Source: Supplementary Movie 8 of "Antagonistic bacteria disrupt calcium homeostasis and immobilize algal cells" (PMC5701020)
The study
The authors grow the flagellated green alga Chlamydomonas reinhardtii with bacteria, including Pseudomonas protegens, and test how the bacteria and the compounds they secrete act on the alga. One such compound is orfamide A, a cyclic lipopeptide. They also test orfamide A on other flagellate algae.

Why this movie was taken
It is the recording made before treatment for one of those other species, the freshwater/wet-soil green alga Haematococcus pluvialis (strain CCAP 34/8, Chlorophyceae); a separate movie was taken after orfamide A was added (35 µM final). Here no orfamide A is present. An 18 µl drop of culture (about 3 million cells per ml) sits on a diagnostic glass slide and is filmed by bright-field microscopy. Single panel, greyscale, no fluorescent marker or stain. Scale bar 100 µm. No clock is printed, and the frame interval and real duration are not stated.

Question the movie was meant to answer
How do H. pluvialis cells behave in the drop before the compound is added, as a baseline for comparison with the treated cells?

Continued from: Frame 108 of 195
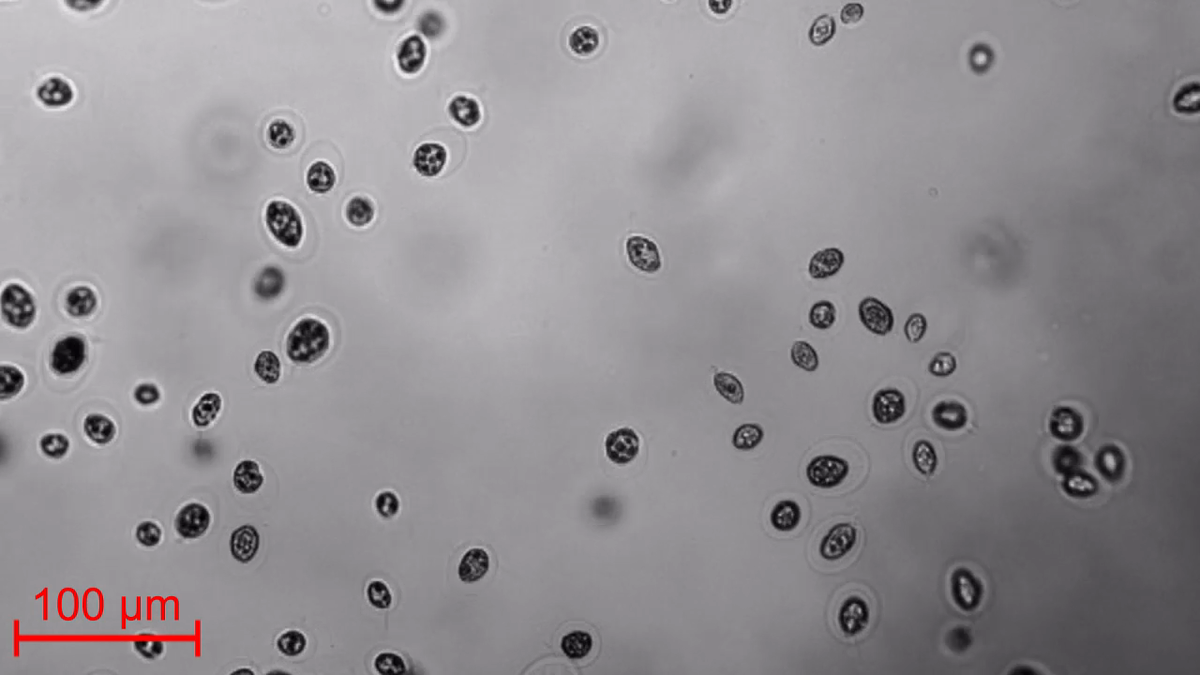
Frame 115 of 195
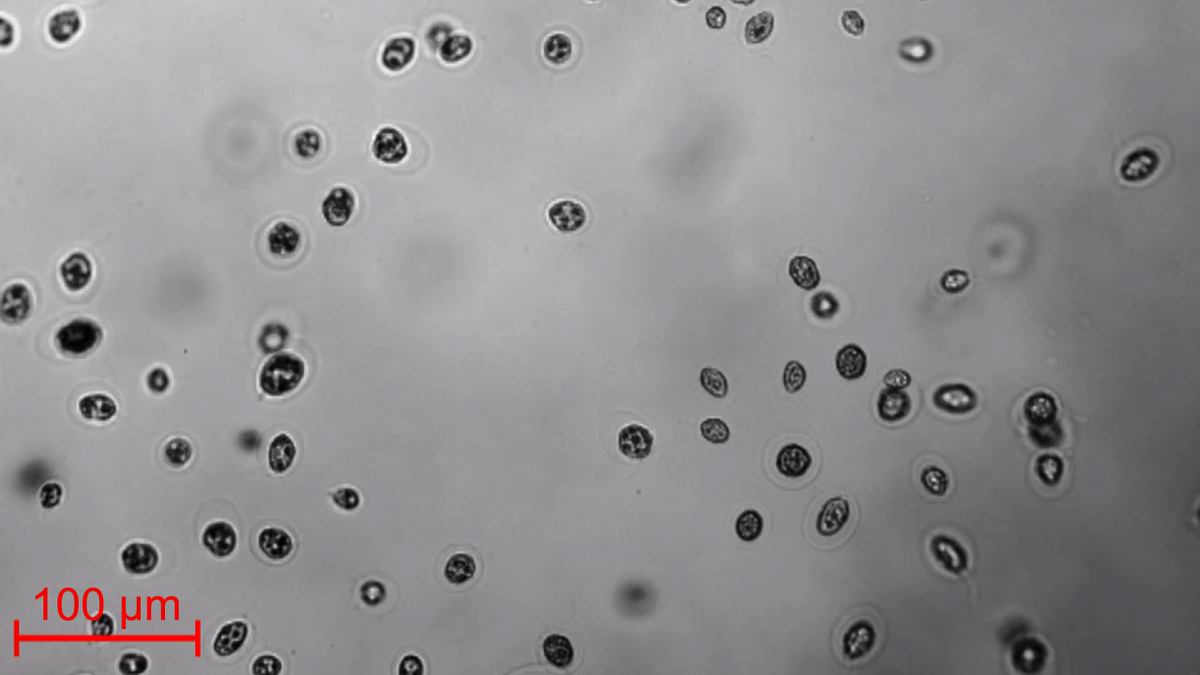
The zoospores keep swimming, and one below the large granular cell shows how its lopsided matrix relates to swimming direction. It moves about 15 µm sideways with its clear matrix bulging behind, then turns and travels about 30 µm toward the scale bar, with the bulge again at the rear. This suggests that the body sits near the leading, probably flagellar, pole. Another small cell advances about 20 µm with a thread at its narrow front.

In the right-hand group, two adjacent small cells pass in opposite directions, by about 30 and 45 µm, as expected of independent propulsion. A ringed spindle lower there instead moves about 20 µm tail first, trailing two fine parallel threads, probably its paired flagella. Some neighbours shift partly the same way, so current may help, but the specks nearer the middle drift only about 10 µm and not in that direction. Brief backward swimming is the likelier reading: in Chlamydomonas, flagella can switch from the asymmetric stroke to a symmetric one (PMC11621555), and such a switch can drive the cell in reverse.

The very dark cell shifts about 11 µm against the local current, since a suspended speck about 60 µm away slips about 8 µm the opposite way, with the granular cell. This is a first sign that the dark cell may propel itself. The far-right overlap persists, with a blurred partner, leaving attachment undecided. No cell visibly bursts or encysts.

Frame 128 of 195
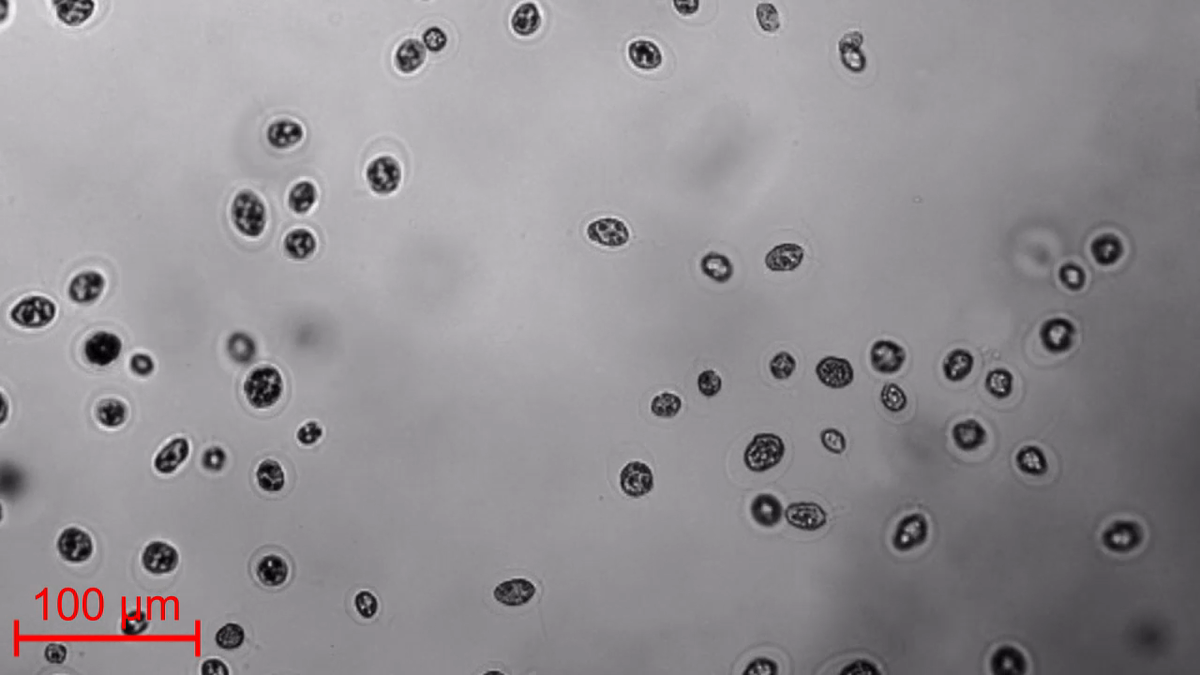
The zoospores keep swimming, and the far-right overlap, left undecided earlier, now resolves: its members spread apart by roughly 70 µm, so they were not lastingly attached. In the upper right-hand group, a blurred cell closes on its spindle-shaped neighbour, crosses it and leaves on the opposite side, about 60 µm from its start and now sharper. The neighbour shifts only about 10 µm, so self-propulsion at different depths explains this better than flow.

At the far right edge, a ringed cell advances along its long axis for about 35 µm, then turns and looks rounder, probably tilting end-on. A smaller cell converging on it turns at about the same time, and both then shift the same way, perhaps in local flow.

The large granular cell moves sideways and returns, overlapping its blurred neighbour until the two separate by about 25 µm. The very dark cell shifts about 15 µm and becomes round within a few frames, which fits tilting better than encystment. A suspended speck nearby follows part of its sideways bobbing but not its net advance, so weak propulsion is the better reading. No cell visibly bursts.

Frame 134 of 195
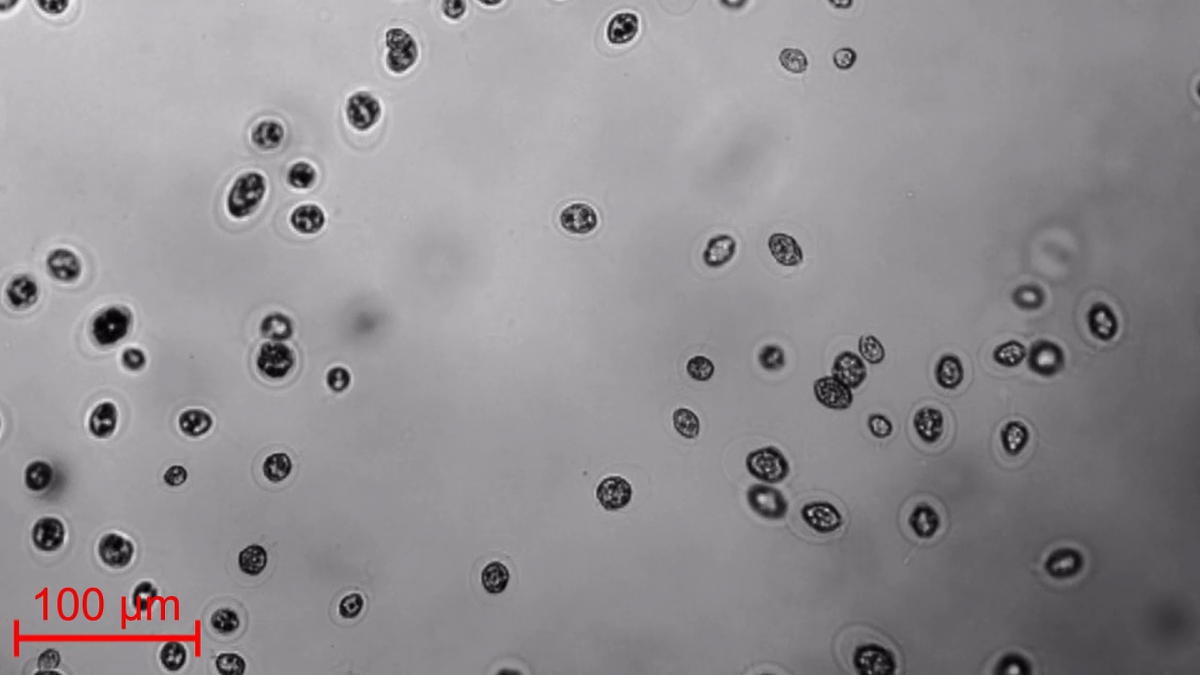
The zoospores keep swimming, and a crossing between the large granular and very dark cells again separates propulsion from drift. A small blurred cell closes on a spindle, touches or overlaps it, then passes to its other side. Each travels about 22 µm in roughly opposite directions, and the small cell sharpens as it changes depth. The spindle ends rounder, probably tilting end-on.

Nearby, a small cell with a thread at its leading end runs about 30 µm, mostly in the first two frames, then slows, as if its flagella change their beat; the beat itself is unresolved.

Contacts form and dissolve: near the upper edge a doublet separates to about 30 µm, while two right-hand cells come to overlap and the granular cell meets its blurred neighbour again. The very dark cell shifts about 13 µm in nearly the same direction as the granular cell, but a suspended speck between them moves only about 4 µm. Local drift is therefore too small to carry it, and slow propulsion is likely unless flow is faster at its own depth. No cell visibly bursts or encysts.

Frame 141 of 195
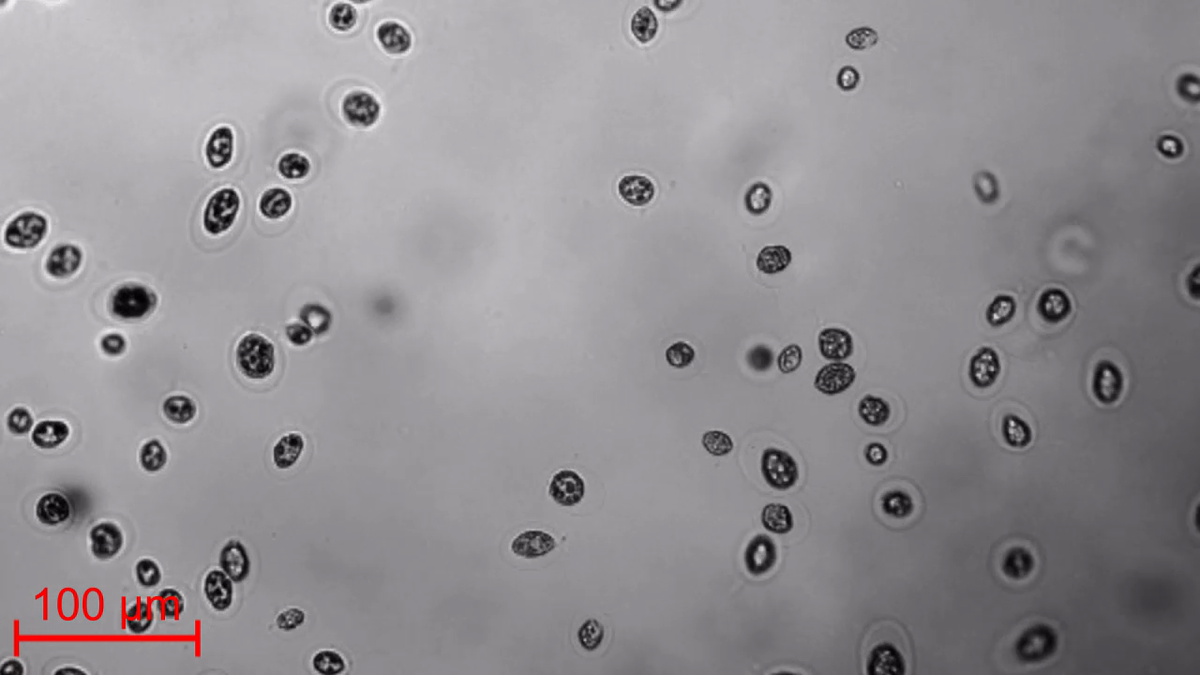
The zoospores keep swimming, and two small ones at the upper right cross in a way that points to self-propulsion. The speckled cell travels nearly 40 µm, overlaps its brighter neighbour for a frame or two, then passes beyond it, while the neighbour shifts only about 10 µm. In the lower middle, a rounded cell lengthens into a spindle, probably tilting side-on, and runs nearly 30 µm while a neighbour moves about as far the opposite way.

Contacts keep turning over. The blurred cell leaves the large granular one, and a small swimmer travels about 30 µm to overlap it instead. In the right-hand group one cell slides off a touching pair and goes about 45 µm, but the pair stays together, so brief attachment is possible there.

The very dark cell shifts nearly 20 µm away from its small neighbour. An out-of-focus body nearby moves similarly, but a suspended speck in focus slips only about 7 µm and in another direction. Since the dark cell first went against the local current it has advanced about 40 µm while the speck ended almost where it was, so I now take it for a slow swimmer. No cell visibly bursts or encysts.

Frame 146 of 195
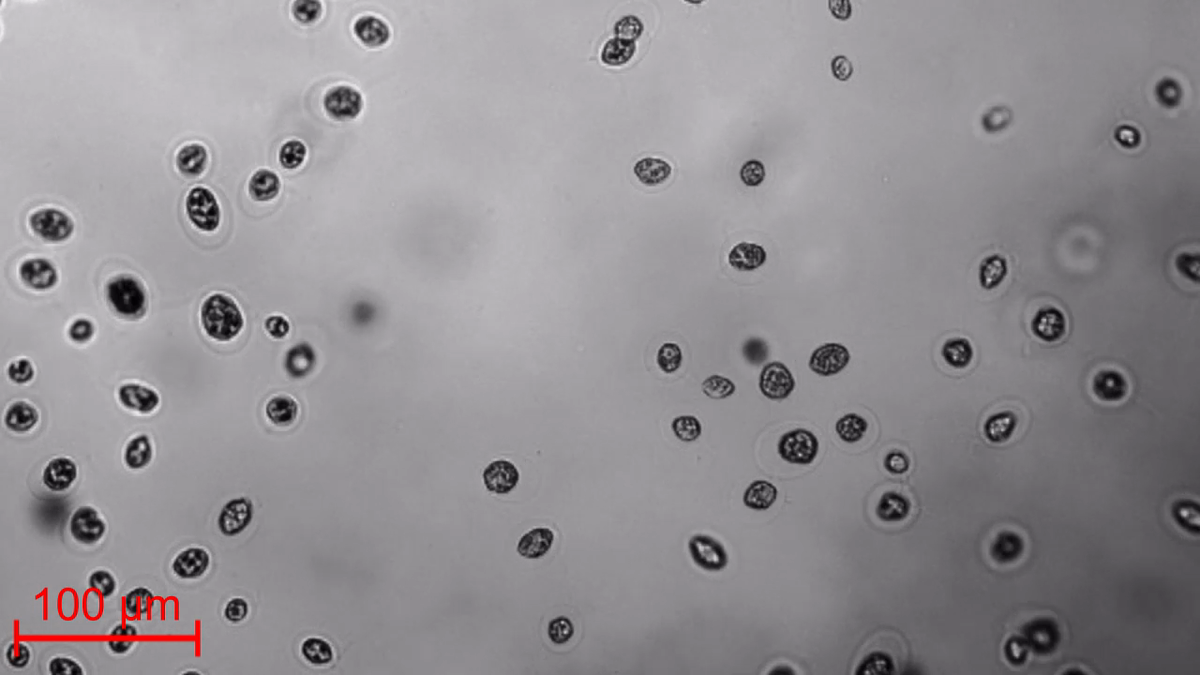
The zoospores keep swimming and steering. In the right-hand group, a dark spindle travels about 28 µm on a curved path while its long axis swings steadily through more than 90°. Such turning along the path fits flagella pulling unequally over several beats, though the beat is unresolved.

The touching pair that I suspected of brief attachment now parts to about 30 µm, so it was not lastingly attached. One of that pair and a small cell each move about 40 µm the same way. An out-of-focus body, crossed by the small cell, shifts only about 3 µm, so propulsion explains this better than uniform drift.

The large granular cell moves nearly 30 µm, whereas the very dark cell moves only about 5 µm and reorients. This favours propulsion of the granular cell, while the dark one nearly pauses and turns. Two cells at the upper edge come into contact and stay together for several frames, leaving attachment undecided. No cell visibly bursts or encysts.

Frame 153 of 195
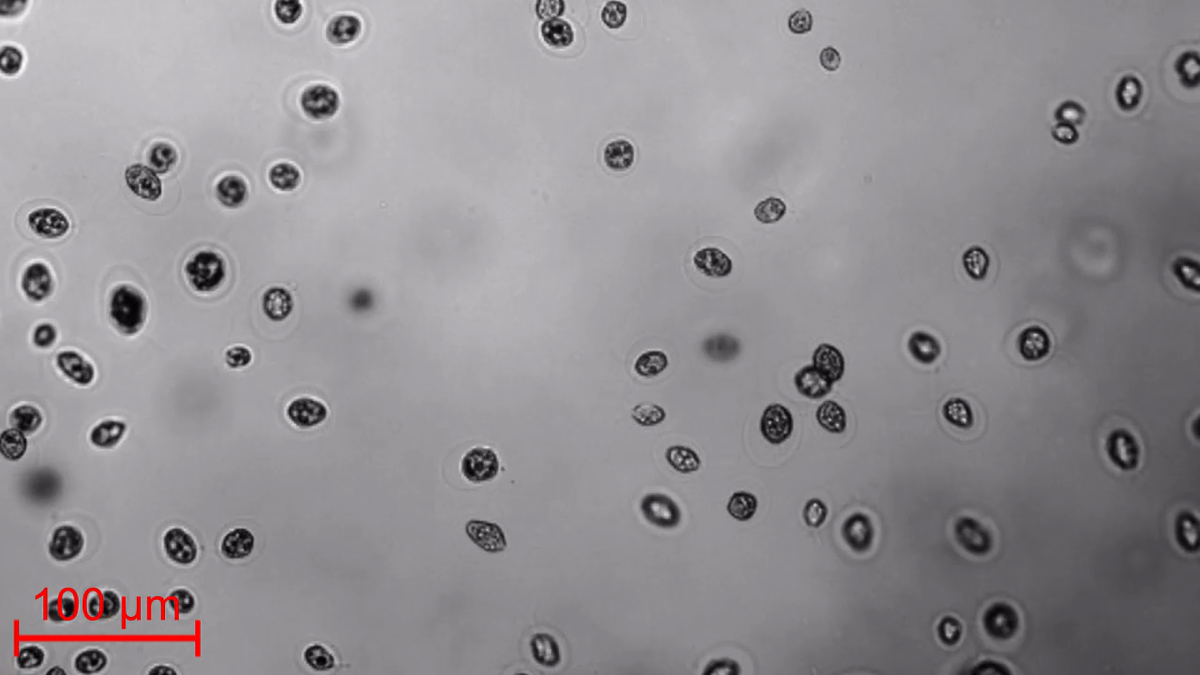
The zoospores keep swimming and changing depth, and the area beside the large granular cell shows both. A blurred ringed cell rises past it by about 34 µm and comes into focus, while a small neighbour crosses it the other way and ends about 28 µm from its start. Midway, a fine thread projects from the small cell toward its coming course, again fitting a flagellum that pulls. The large granular cell travels about 27 µm, yet the very dark cell and an out-of-focus body nearby each shift only about 7 µm, in opposite directions. This strengthens the case that the granular cell propels itself, while the dark one is still nearly idle.

Many cells on the far side drift alike, but one blurred swimmer goes about 40 µm against them and overlaps an oncoming cell. The upper-edge pair, undecided before, pivots yet stays together over nearly 40 µm. A neighbour moves the same way, so shared flow or brief attachment could explain it. No cell visibly bursts or encysts.

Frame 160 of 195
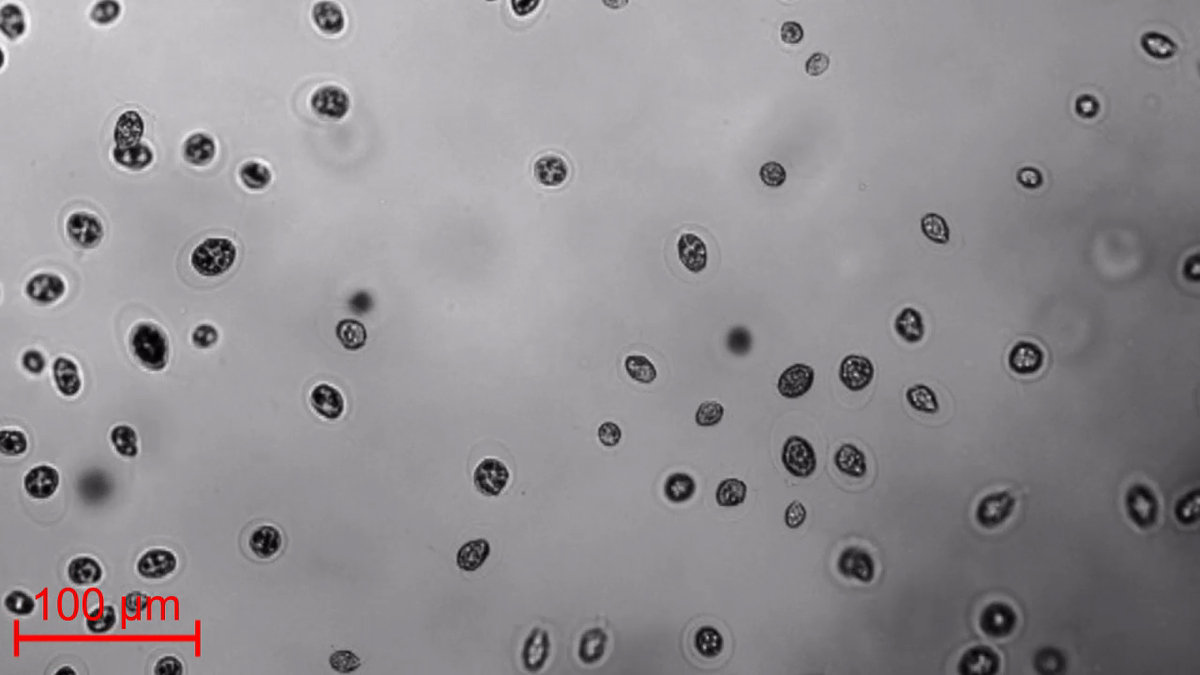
The zoospores keep swimming, and the very dark cell resumes its slow swimming. It travels about 24 µm roughly along its long axis, with its body near the front of its matrix and the clear bulge trailing. The granular cell meanwhile moves only about 9 µm in a different direction, and a small neighbour goes about 21 µm nearly the opposite way. Local flow may add some of the distance: one out-of-focus body stays put but another shifts nearly 30 µm. The granular cell also turns oval as its matrix trails and a faint thread appears ahead, again fitting anterior flagella that pull.

Two contacting right-hand cells slide across each other and separate to about 33 µm, and an upper-right pair parts to about 50 µm, so neither contact lasts. Near the granular cell, a spindle slides around its partner without leaving it. The undecided upper-edge pair moves out of view. No cell visibly bursts or encysts.

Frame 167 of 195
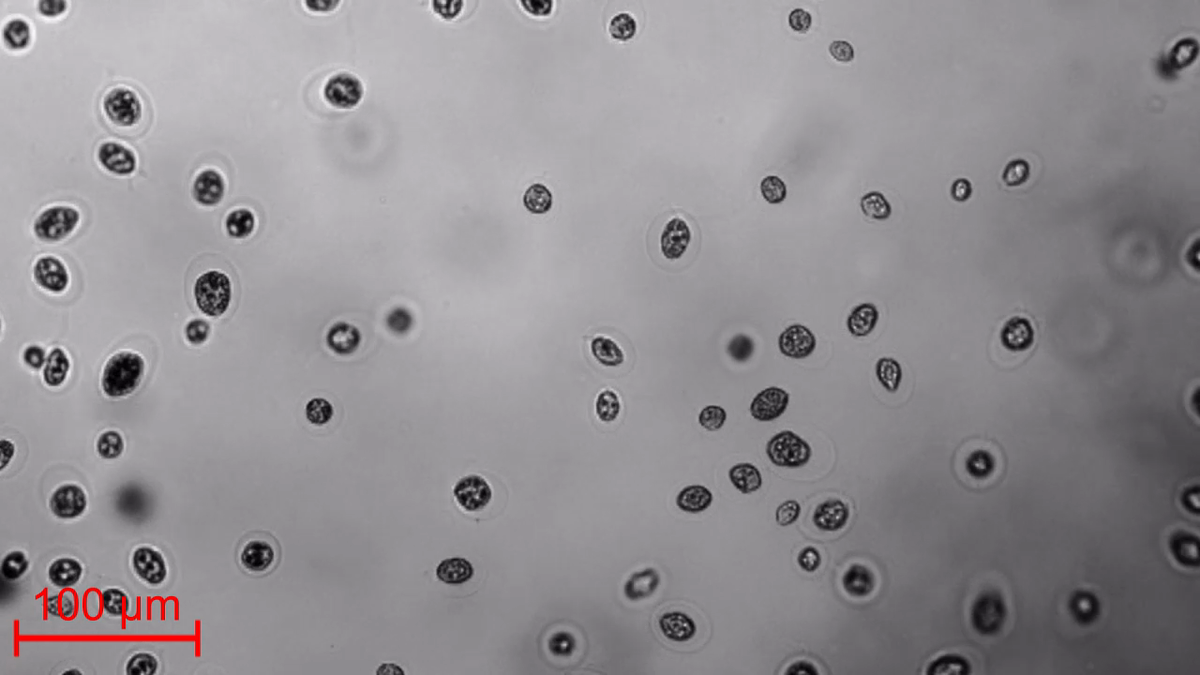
The zoospores keep swimming, and the very dark cell now shows active steering. It first creeps along its old heading, then its long axis swings by roughly 60° and it speeds up along the new one, ending about 22 µm away. Two out-of-focus bodies nearby move about 23 µm in nearly the opposite direction, so simple shared drift cannot explain this. Propulsion by unequally pulling flagella is now the best reading, although none are resolved on this cell. The large granular cell likewise turns through almost a right angle, then travels along its new axis with its clear matrix trailing, for about 19 µm overall.

The spindle that had slid around its partner now leaves it by about 28 µm, and a blurred compact body in the right-hand group resolves into two separate cells. At the upper right, three cells move inward by 35–53 µm while a neighbour shifts only about 9 µm, so speeds remain individual. No cell visibly bursts or encysts.

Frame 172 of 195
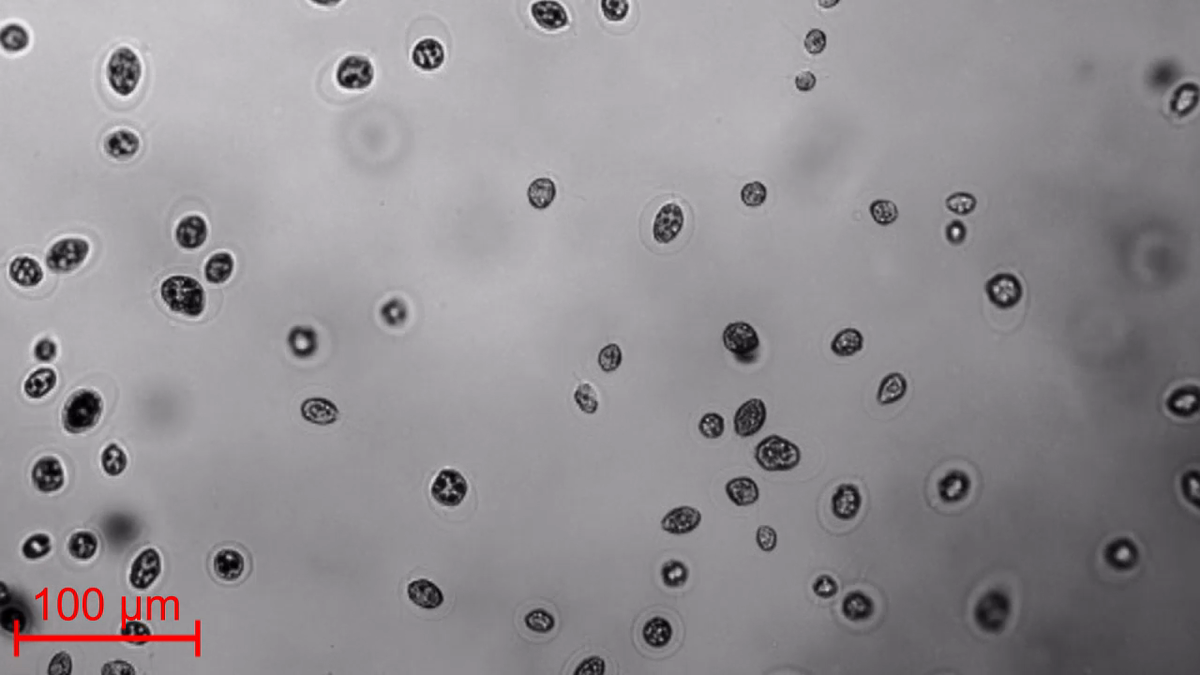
The zoospores keep swimming, and the very dark cell now holds a steady course, which supports calling it a slow swimmer. It covers about 29 µm along its long axis with its clear matrix trailing, while a neighbour goes about 18 µm across that course. One out-of-focus body shifts about 16 µm in a similar direction, so flow may add some of the distance.

In the right-hand group, a spindle swings its long axis well beyond 90° but shifts only about 13 µm, a turn almost in place that unequal pulling by its flagella could produce. A cell nearby travels about 31 µm and overlaps a blurred body that barely moves, so the two lie at different depths and propulsion explains the difference better than uniform flow.

A small cell slides over or under the large granular one, with contact undecided. An overlapping pair beside the dark cell parts to about 19 µm. No cell visibly bursts or encysts.

